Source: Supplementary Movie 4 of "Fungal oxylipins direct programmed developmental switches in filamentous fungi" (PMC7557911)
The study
The authors add purified oxylipins (oxygenated fatty acids) to filamentous fungi, mainly the human pathogen Aspergillus fumigatus, film individual hyphae in small-volume microfluidic wells, and test what these compounds do to growth and development. 5,8-diHODE is an oxylipin derived from linoleic acid by the fungal enzyme PpoA.

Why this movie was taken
It shows a second commonly used wild-type A. fumigatus clinical isolate, CEA10, germinated and growing in glucose minimal medium (GMM) with 5 µg/mL 5,8-diHODE. A companion movie shows CEA10 in GMM with the solvent, ethanol. Single panel, greyscale phase contrast with a 20x objective; no fluorescent marker. The movie covers 15-20 h after incubation began; the printed clock counts from the start of imaging, 0.006 to 5.010 h. The methods give one image every 15 min, but the file seems to hold more distinct frames than that, so the interval is unsure. Culture at 37 °C. Scale bar 50 µm.

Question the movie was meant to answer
How do hyphae of this strain grow, and what form do they take, over about 5 h in the presence of 5,8-diHODE?

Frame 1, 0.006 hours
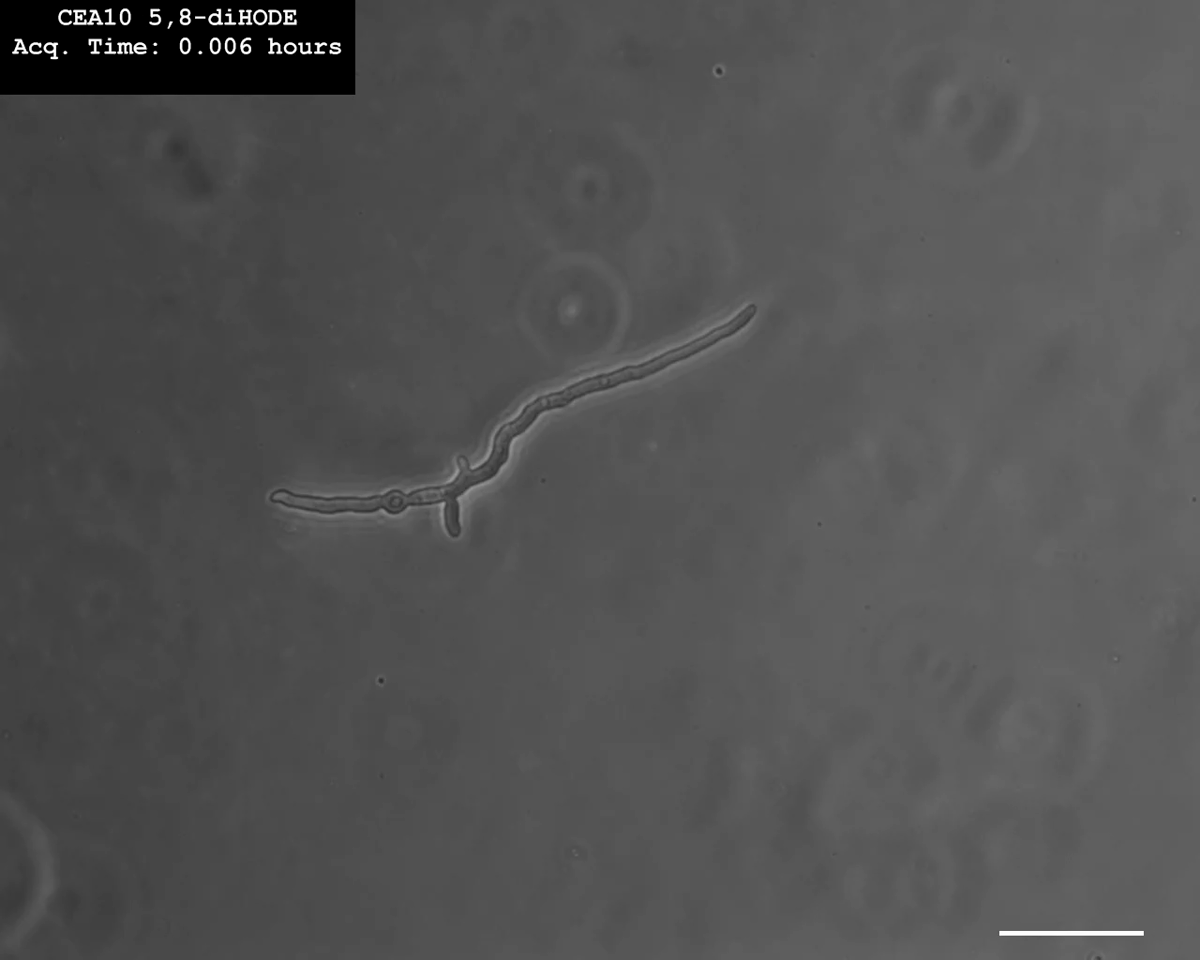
This is a young colony of *A. fumigatus* founded by one spore. A conidium swells, sets up a polarity axis and pushes out a germ tube that becomes a hypha. In filamentous fungi generally, a hypha lengthens only at its tip, where motor proteins deliver vesicles of membrane and wall-building enzymes to a vesicle supply centre, the Spitzenkörper; the wall behind the tip stiffens. A lateral branch requires a new polarity site, with local wall loosening and renewed secretion, in a subapical compartment. Branching therefore sets how many growing tips share the colony's resources. The experiment asks how 5,8-diHODE, a product of the fungus's own PpoA, affects this balance between extension and branching in CEA10.

After about 15 h, the germling is already polarized in two directions. The round, swollen body is probably the original conidium, with one germ tube of roughly 40 µm and an opposite, sinuous main hypha of about 145 µm. Near the spore, two laterals have emerged almost opposite each other on the main hypha: a branch of about 15 µm and a shorter bud, probably initiated later. Branching has thus begun well behind the leading tip, but one frame cannot show which tips are growing, or attribute this form to the oxylipin without the ethanol control.

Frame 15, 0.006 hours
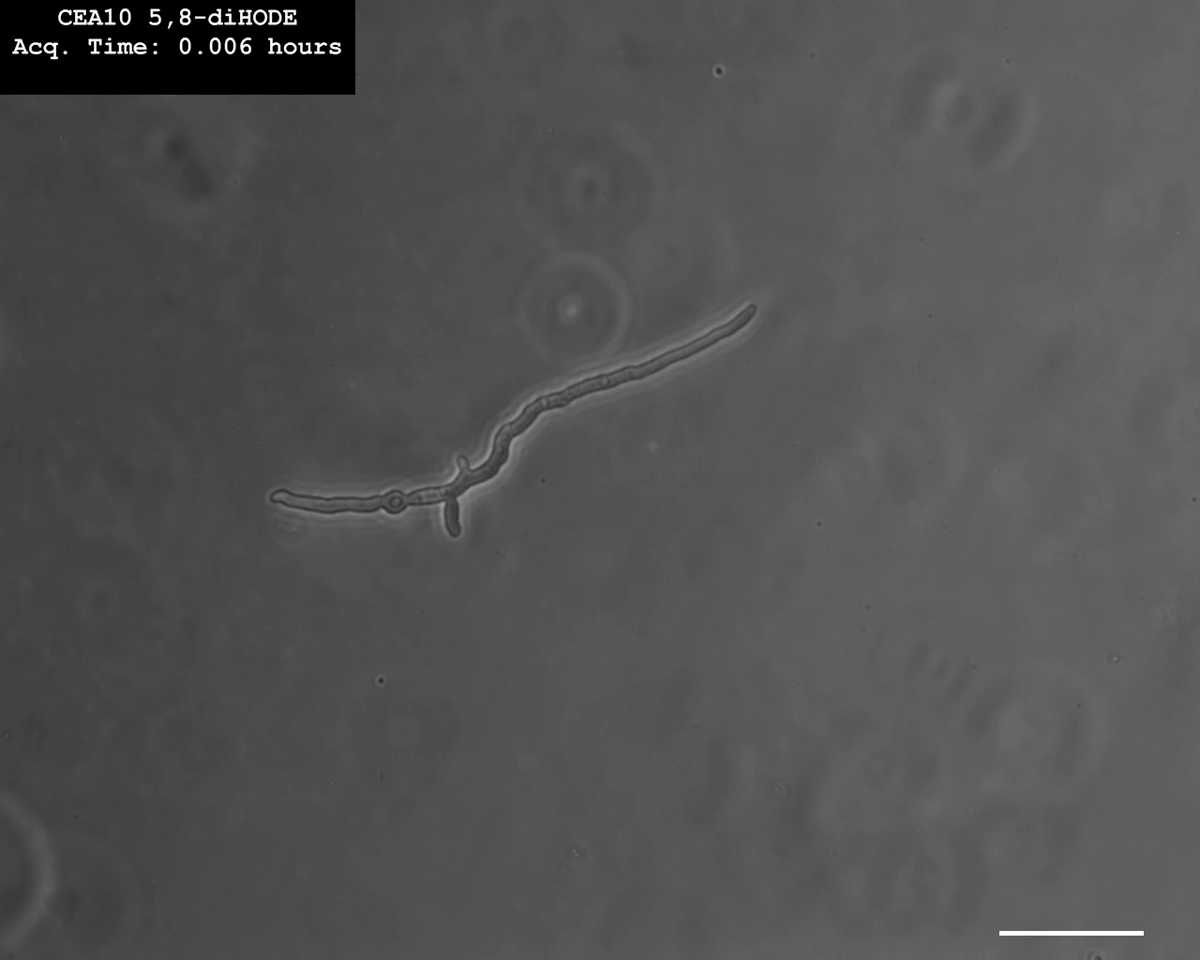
The germling shows no measurable growth here: both ends of the fungus, the 15 µm branch and the opposite bud keep their lengths, and no new branch site appears. This is not evidence that 5,8-diHODE has halted the tips, because the printed clock still reads 0.006 h and little or no biological time has passed. Hyphae of *Aspergillus* at 37 °C generally extend by something like a micrometre or less per minute, so secretion at the tips could be fully active without moving an apex visibly within seconds. The unchanged outline is therefore a baseline for judging which of the four tips later extends, and whether the bud matures into a branch.

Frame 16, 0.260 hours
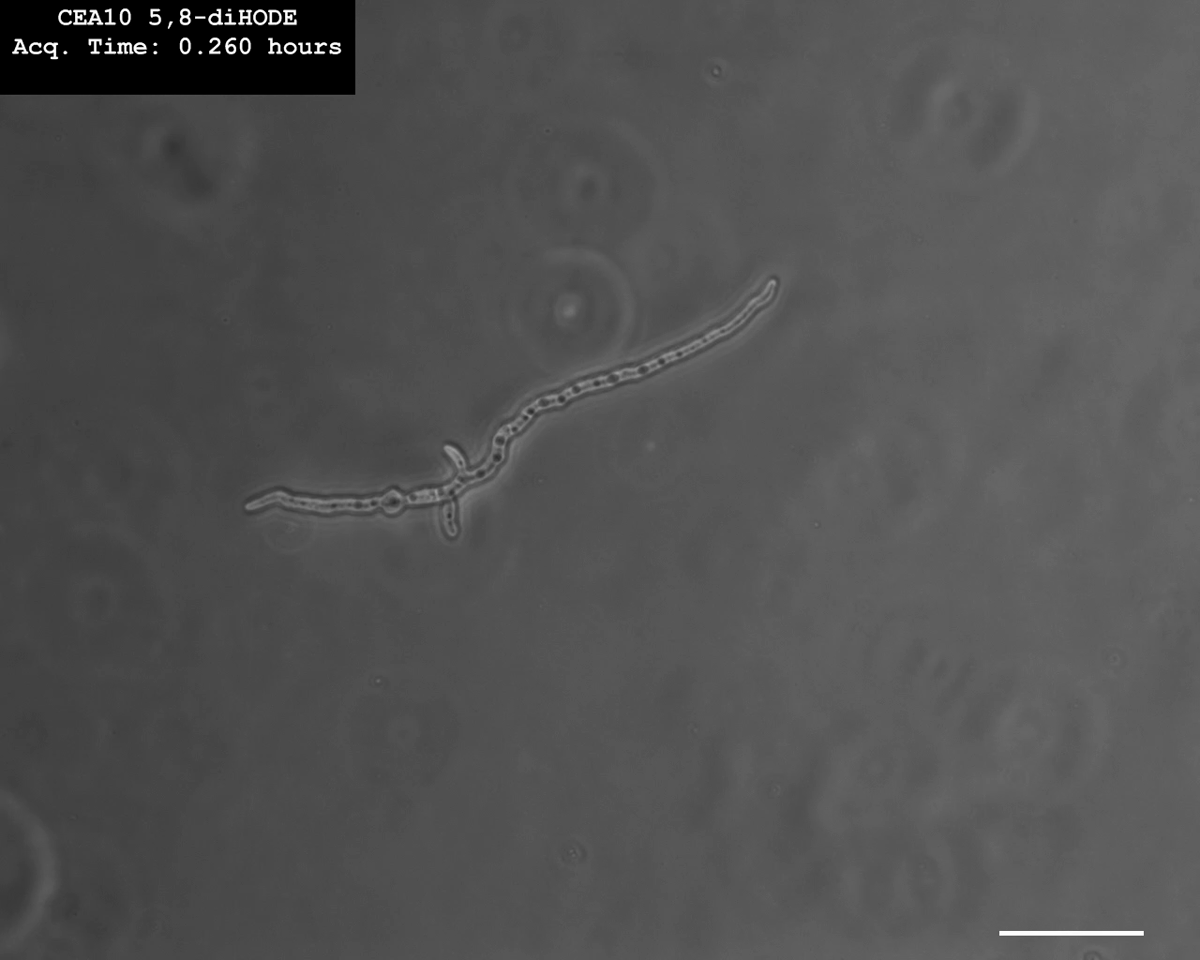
Three of the four tips are extending, so secretion and wall synthesis continue in 5,8-diHODE. Over about 15 min the main hypha's apex advances roughly 13 µm and the opposite germ tube about 10 µm, or 0.7-0.9 µm/min. The bud doubles from about 6 to 12 µm, which confirms it as a true branch with its own polarity site. The older 15 µm lateral barely moves: its tip may have paused, perhaps because vesicle supply favours other apices, but one interval cannot settle this.

Both end tips lay down wall along shifted axes, but the turns began before filming: at 0.006 h the germ tube already ended in a small hooked beak and the main apex was already tilting. Only the germ tube narrows, from about 6.5-6.8 to 5.7 µm, while the main hypha keeps a width near 5.5 µm. The germ tube therefore probably rebuilt a smaller apex after an earlier pause or disturbance, whereas the main apex merely steered. No new branch site appears.

The dark bodies now lining the hyphae could be vacuoles, lipid droplets or nuclei; a focus change may have revealed them, so they do not demonstrate an oxylipin response.

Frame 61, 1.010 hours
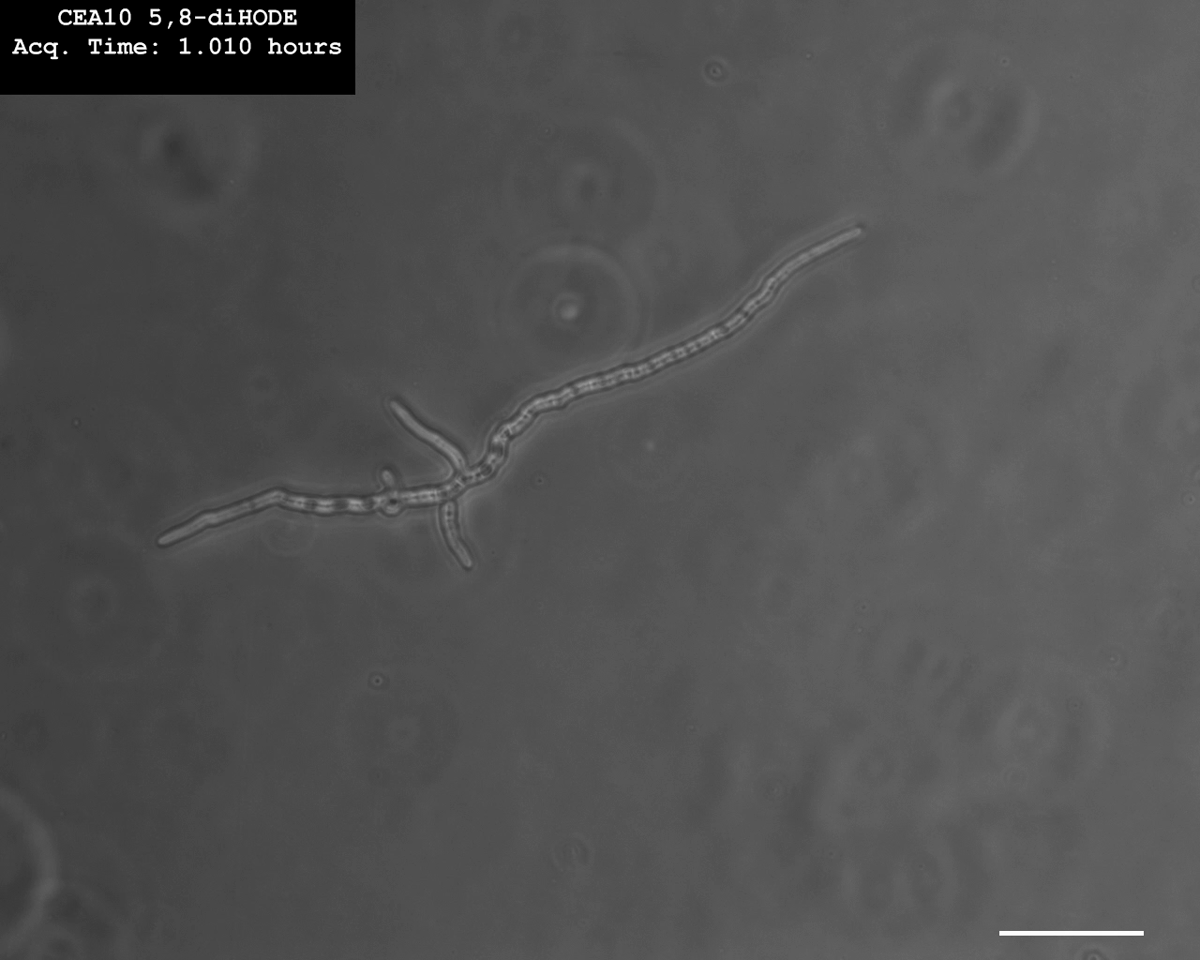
The colony is adding a growth site while its established tips keep extending in 5,8-diHODE. The main apex and opposite germ tube each advance about 33-35 µm in 45 min, or 0.7-0.8 µm/min, matching the earlier rates. Their bends stay where they formed, supporting extension at the apex with fixed wall behind it. The former bud elongates by roughly 24 µm and overtakes the older lateral. That lateral stays still until about 0.5 h, then resumes with a narrower tip, confirming a temporary pause, probably while it rebuilt its secretory apex.

By 0.51 h the conidium has opened a new polarity site on its flank. The outgrowth is a short knob of about 8 µm that slows after 0.76 h, so whether it will become a third germ tube is unclear.

Older segments now look banded while new apical segments are smooth, perhaps because vacuoles occupy the rear and vesicle-rich cytoplasm fills the tips, although focus may contribute. Without the ethanol control, none of this can be assigned to the oxylipin.

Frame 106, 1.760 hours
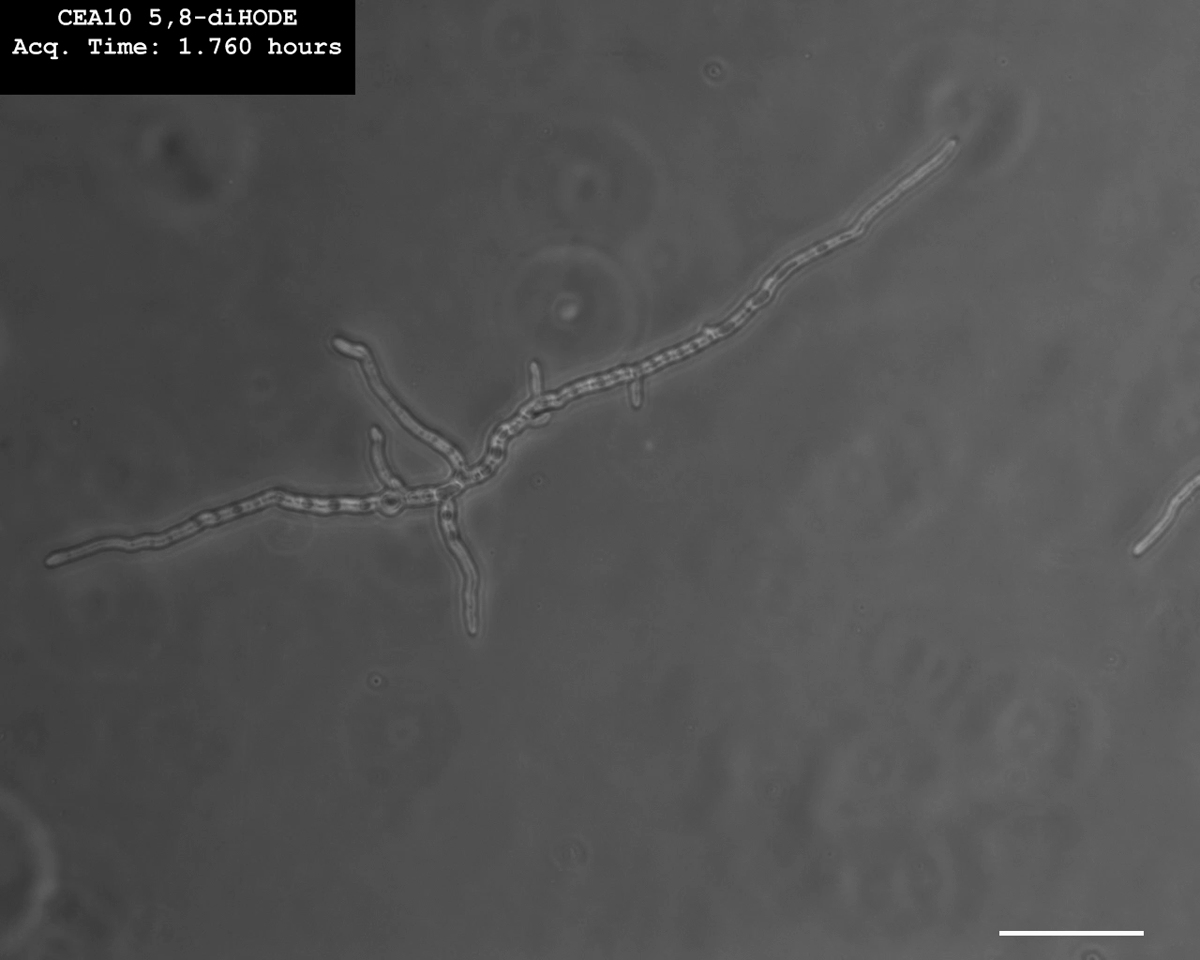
The colony is now branching along the main hypha while its leading tips keep extending. By 1.26 h a bump has opened on this hypha with a short bud directly opposite it, and about 35 µm further forward a slight swelling stands out as a second lateral by 1.51 h. At 1.76 h the two laterals measure about 14 and 11 µm, while the opposite bud is still short and lies pressed along its parent hypha. A slight bulge further forward may be another site. The sites open almost together on existing hypha, more than 100 µm behind the apex, so the old subapical region probably became competent to establish polarity as a whole.

These outlets do not slow the leaders: the main apex advances about 45 µm (1.0 µm/min) and the opposite germ tube about 39 µm, so secretory supply seems to be expanding with the colony. The conidial knob resumes and gains roughly 16 µm, becoming a third germ tube. The former bud's tip, after growing about 20 µm, swerves sharply and widens, suggesting its Spitzenkörper shifted.

Dark bodies now occupy segments that were smooth earlier, which favours vacuolation with age over focus alone. A neighbouring hypha also grows into view.

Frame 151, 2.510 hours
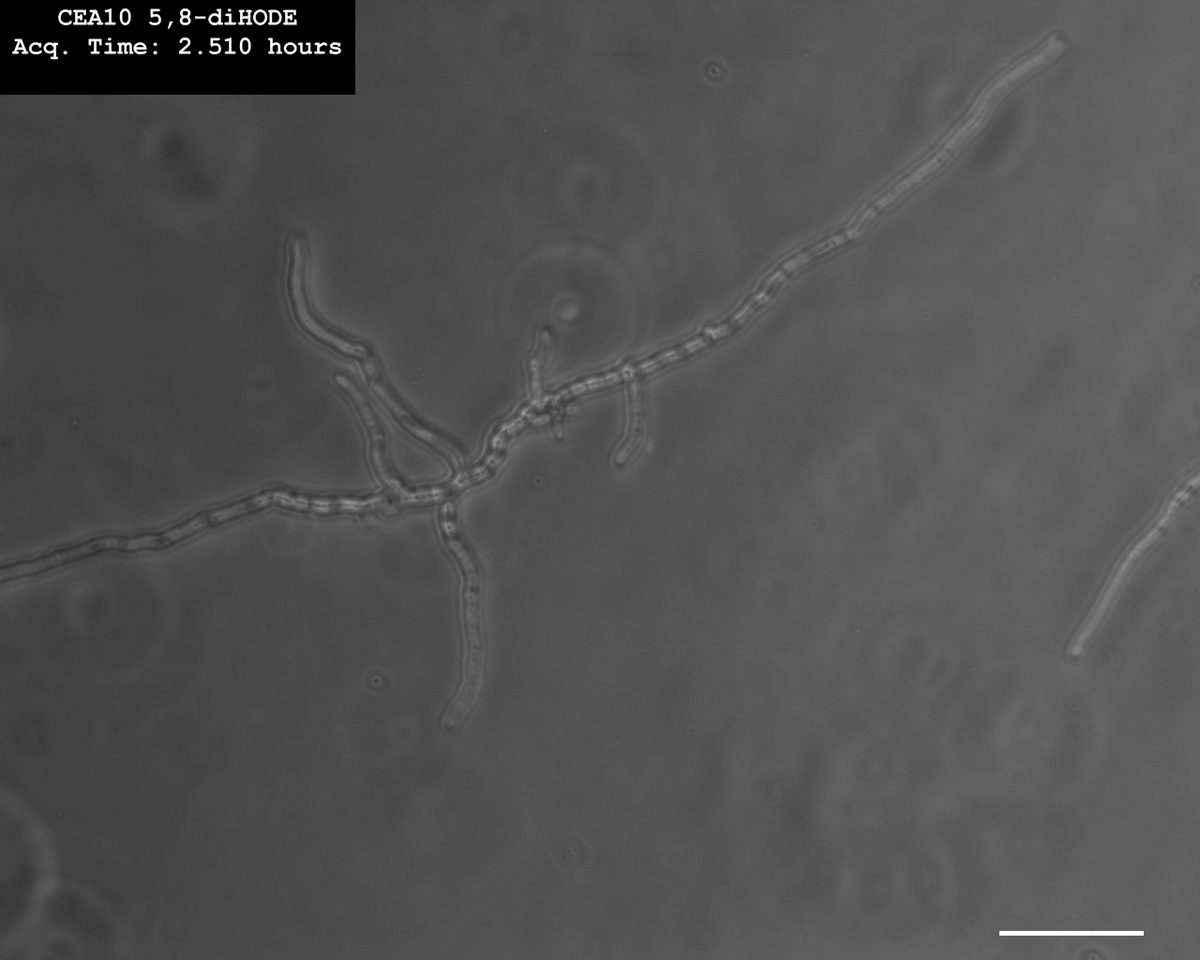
The colony is now converting new polarity sites into working branches while its leaders speed up, so its total secretory capacity is still expanding in 5,8-diHODE. The main apex advances about 52 µm (roughly 1.1 µm/min), and the opposite germ tube keeps a similar pace until it leaves view by 2.26 h. The former bud adds some 40 µm; its kink stays fixed while its tip curves onto a new axis, so the swerve redirected the apex without stopping it. The older lateral gains about 35 µm.

Younger sites grow more slowly: the two laterals on the main hypha add roughly 12 and 20 µm, the conidial tube about 22 µm. They are probably still assembling their vesicle supply. The short bud opposite the first lateral stays pressed against its parent, and a fresh outgrowth opens just ahead of it by 2.01 h and reaches about 9 µm. This could be the bud's own tip turning outward or a separate site; the overlap hides which. The slight bulge further forward has not developed, so it was probably not an active branch site.

The neighbouring hypha extends about 42 µm, showing that brisk growth is not peculiar to this colony. Several tips blur as they probably leave the focal plane, so their apparent widening is uncertain.

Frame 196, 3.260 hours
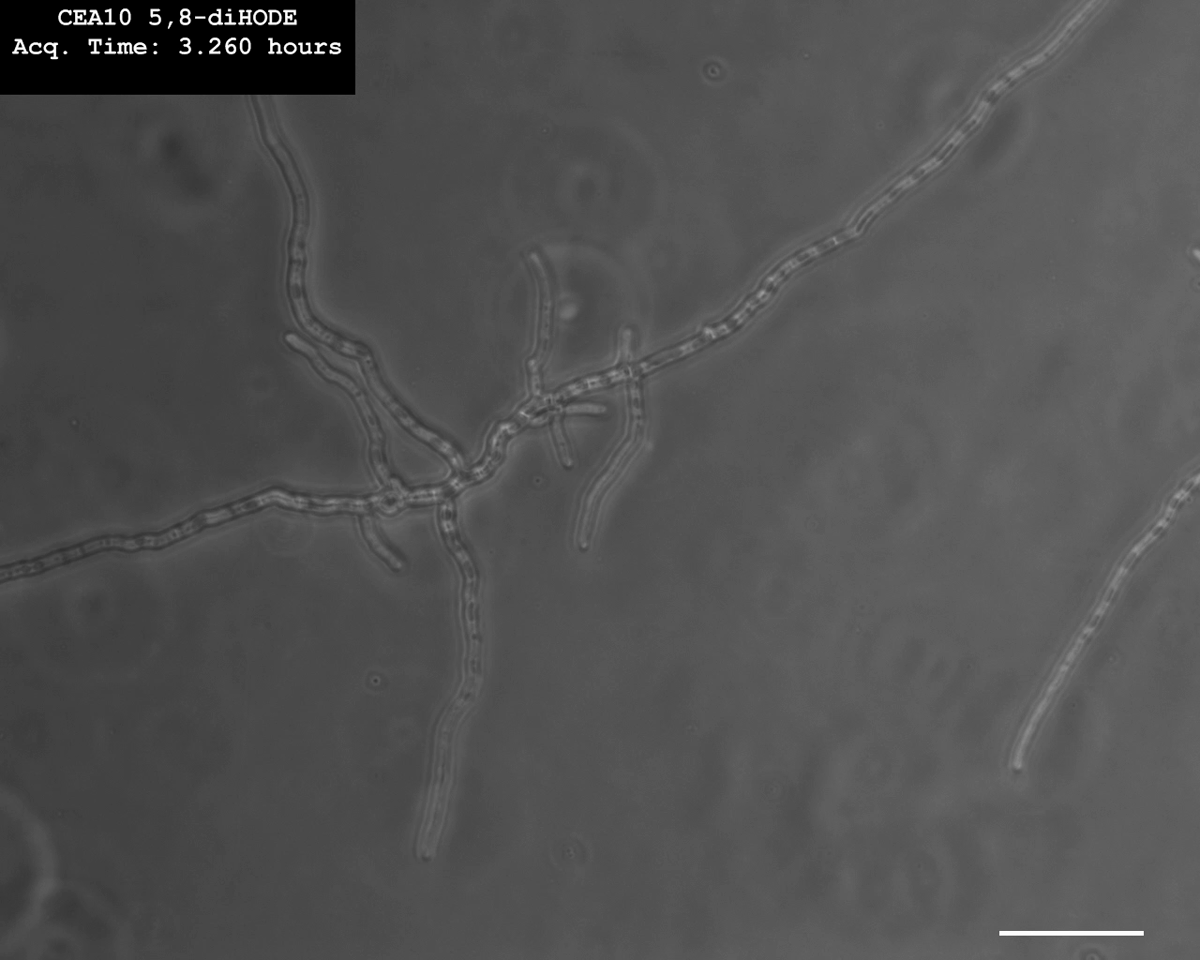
The colony is filling in behind its leaders, opening three new growth sites in 5,8-diHODE. By 2.76 h, short outgrowths appear opposite the second lateral, beside the outgrowth facing the first, and on the germ tube next to the conidium; they now measure roughly 14, 15 and 20 µm. All lie on old hypha, so regions that have already branched are being used again. Perhaps polarity proteins or nearby septa mark them; thin lines crossing the hypha by the first and second laterals could be septa.

Young laterals are maturing, since the two on the main hypha add about 27 and 32 µm, faster than before. The older lateral gains about 46 µm (1.0 µm/min), and the former bud runs at about 1.3 µm/min before its tip is hidden. The main apex leaves view by 2.76 h, so its speed is now unknown. The conidial tube holds steady (23 µm), bending alongside the former bud without visible fusion.

Dark bodies reach recently smooth segments, consistent with vacuolation following the tips.

